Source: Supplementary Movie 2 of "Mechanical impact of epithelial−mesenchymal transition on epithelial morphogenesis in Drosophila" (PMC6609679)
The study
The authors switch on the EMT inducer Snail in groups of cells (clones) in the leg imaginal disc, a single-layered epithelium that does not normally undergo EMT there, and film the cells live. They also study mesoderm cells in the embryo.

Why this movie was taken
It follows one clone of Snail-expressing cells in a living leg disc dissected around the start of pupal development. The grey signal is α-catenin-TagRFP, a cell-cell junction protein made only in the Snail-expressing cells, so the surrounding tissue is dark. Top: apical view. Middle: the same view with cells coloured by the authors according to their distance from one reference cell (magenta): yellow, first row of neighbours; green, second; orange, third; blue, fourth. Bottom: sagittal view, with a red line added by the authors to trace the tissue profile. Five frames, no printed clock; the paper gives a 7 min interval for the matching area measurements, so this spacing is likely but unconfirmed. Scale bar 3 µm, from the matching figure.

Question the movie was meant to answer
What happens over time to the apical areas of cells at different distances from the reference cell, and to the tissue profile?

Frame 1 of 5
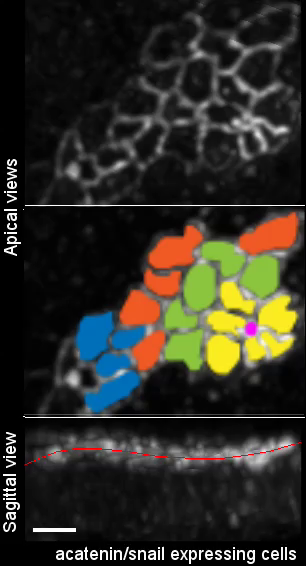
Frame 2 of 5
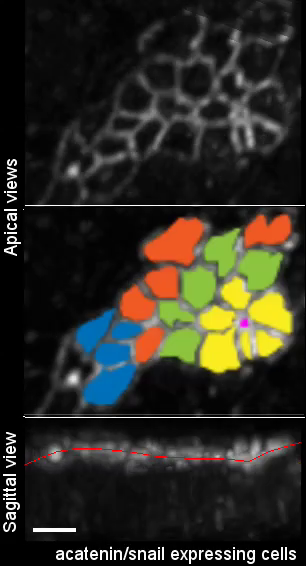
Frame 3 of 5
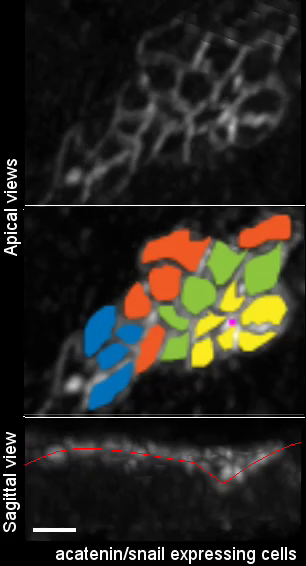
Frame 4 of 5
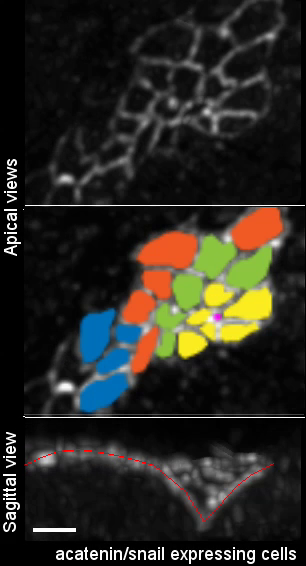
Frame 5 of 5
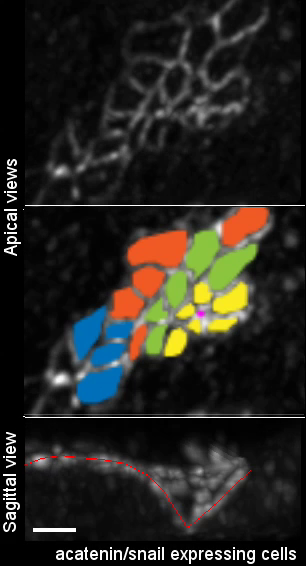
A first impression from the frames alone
A first-row neighbour seems to lose contact with the reference cell while two smaller neighbours meet between them. Seen: in frame 2 this large cell points a corner at the reference apex, with a gap of roughly 0.7 µm between their coloured outlines. By frames 4 and 5 it lies roughly 1.5 µm away by eye, and the small clone-side cell and the former sliver close in between them. Inference: the spoke-like cluster may be partly resolving by neighbour exchange, so one of the six 'first-row' cells would be a second neighbour by the end. Folding would then involve junction remodelling as well as pulling through fixed contacts. If the lost contact were an early adhesion change caused by Snail, it would link EMT to rearrangement, but this is a guess. The exchange could also exist only at the imaged level, with contact kept deeper in the fold.

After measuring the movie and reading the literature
Does one neighbour leave the pulling cell?
In one movie of a Snail-expressing fly leg clone, one of six marked neighbours ends up about twice as far from the shrinking cell while two others close in, but the key step falls between two frames, so a true change of neighbours cannot be told from a mislabelled cell.

The test that would settle this cannot be run: there is no z-stack, no marker for unlabelled cells and no frame between frames 2 and 3, where the change happens. What follows is one neighbour of six, in one clone.

A Snail-expressing cell closes its apex at the hub of six painted neighbours. As painted, one of them, L, moves out. Its gap to the reference cell is 0.94 and 0.60 µm in frames 1-2 and 1.80, 1.61 and 1.63 µm afterwards. The other five stay within 1.24 µm of the reference centre, and shrinking or growing the outlines by a pixel does not change this in frames 3-5. Two small neighbours, W and S, close to 0.10 and 0.35 µm. Clear straight paths from L to the reference fall from 24/42 in frame 2 to 1/33 and 2/21 in frames 4-5. In frame 4 the raw signal between them dips almost to background, as if a cell interior lay there.

Several measurements go the other way. L and the reference share no measurable wall in any frame, and frame 1 already has a short W-S border. The smallest signal dip is larger in frame 1 than later, and BR and S show similar late dips. The cell called S in frame 3 overlaps the earlier S by only 6%, against 66-95% in the other intervals, although L overlaps itself by 90%. An aligned overlay places the bright frame-3 wall between the two earlier sliver walls, as expected if the slit closed and another outline was then painted as S. I first read the dimmer L-S wall as separation, but other walls between painted cells are just as dim, so I withdraw that.

Rearrangement of a crowded corner is still the likeliest reading (about 50%), then an identity error (30%), a depth effect (15%) and no initial contact (5%). A Snail-caused adhesion change, or a role in folding, is untested and nothing here points to it.

The paper does not report an exchange. Fig. 2d keeps L in the first row throughout and fixes the interval at 7:20; Fig. 2e plots only areas. Figs. 1, 10 and Supplementary Fig. 1 do not show it, and the text stresses adhesion. In mouse gastrulation EMT, constricting cells gradually lose edges, so even if true this is one more case of a known behaviour. No other opened movie can test it.

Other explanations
(1) Identity error or slit closure between frames 2 and 3, about 30%: S had narrowed from 1.56 to 0.79 µm2, may have closed into the one bright wall, and the dim loop then painted S would be another cell or part of L. For: 6% overlap, overlay, L area 5.27 to 2.04 µm2 while S rises to 1.02. Against: L overlaps itself by 90%; mapping L to S needs a 1.47 µm jump against 0.71 µm for S to S. 
(2) Depth or projection effect, about 15%: cells at different heights in the V overlie one another and contact persists deeper. For: signal above the red line in frames 4-5, no z-stack. Against: separation is present in frame 3, when the fold is shallow; the other five stay close. 
(3) Never in contact, about 5% as the whole explanation: frame 1 measurements above. Against: in Fig. 2b the L-S wall runs up to the ref cluster in 3 of 3 time points. 
Drift, bleaching and repeated frames cannot make the relative distance change.

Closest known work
Nearest opened: PMC10171865 (passages). Mouse gastrulation EMT: cells' number of edges gradually decreases during constriction, junctions shrink asynchronously, cells rearrange. Same: a constricting EMT cell losing neighbours. Differs: mouse epiblast, no Snail clone, no fold. What would be new is only the setting: one possible case beside a pulling Snail cell in a fly leg disc.
PMC6063940 (opened, passages): neighbours can differ along the apico-basal axis in bent epithelia; supports the depth rival, static shapes.
PMC7349681 (opened): extrusion review; nothing relevant in the passage found.
PMC6658619 and PMC11500814 (abstracts only): leg-fold pulling by dying cells; theory of vertex and rosette resolution.

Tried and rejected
Wall brightness as evidence that L and S parted: fails its own controls. Smallest signal dip as a contact test: does not separate L from BR and S in frames 4-5. Watershed adjacency: leaky, finds zero border for known neighbours in several frames. First frame-4 mask split was wrong, redone in a check. Nine literature searches found no report of this in Snail leg clones; they match titles and abstracts only.

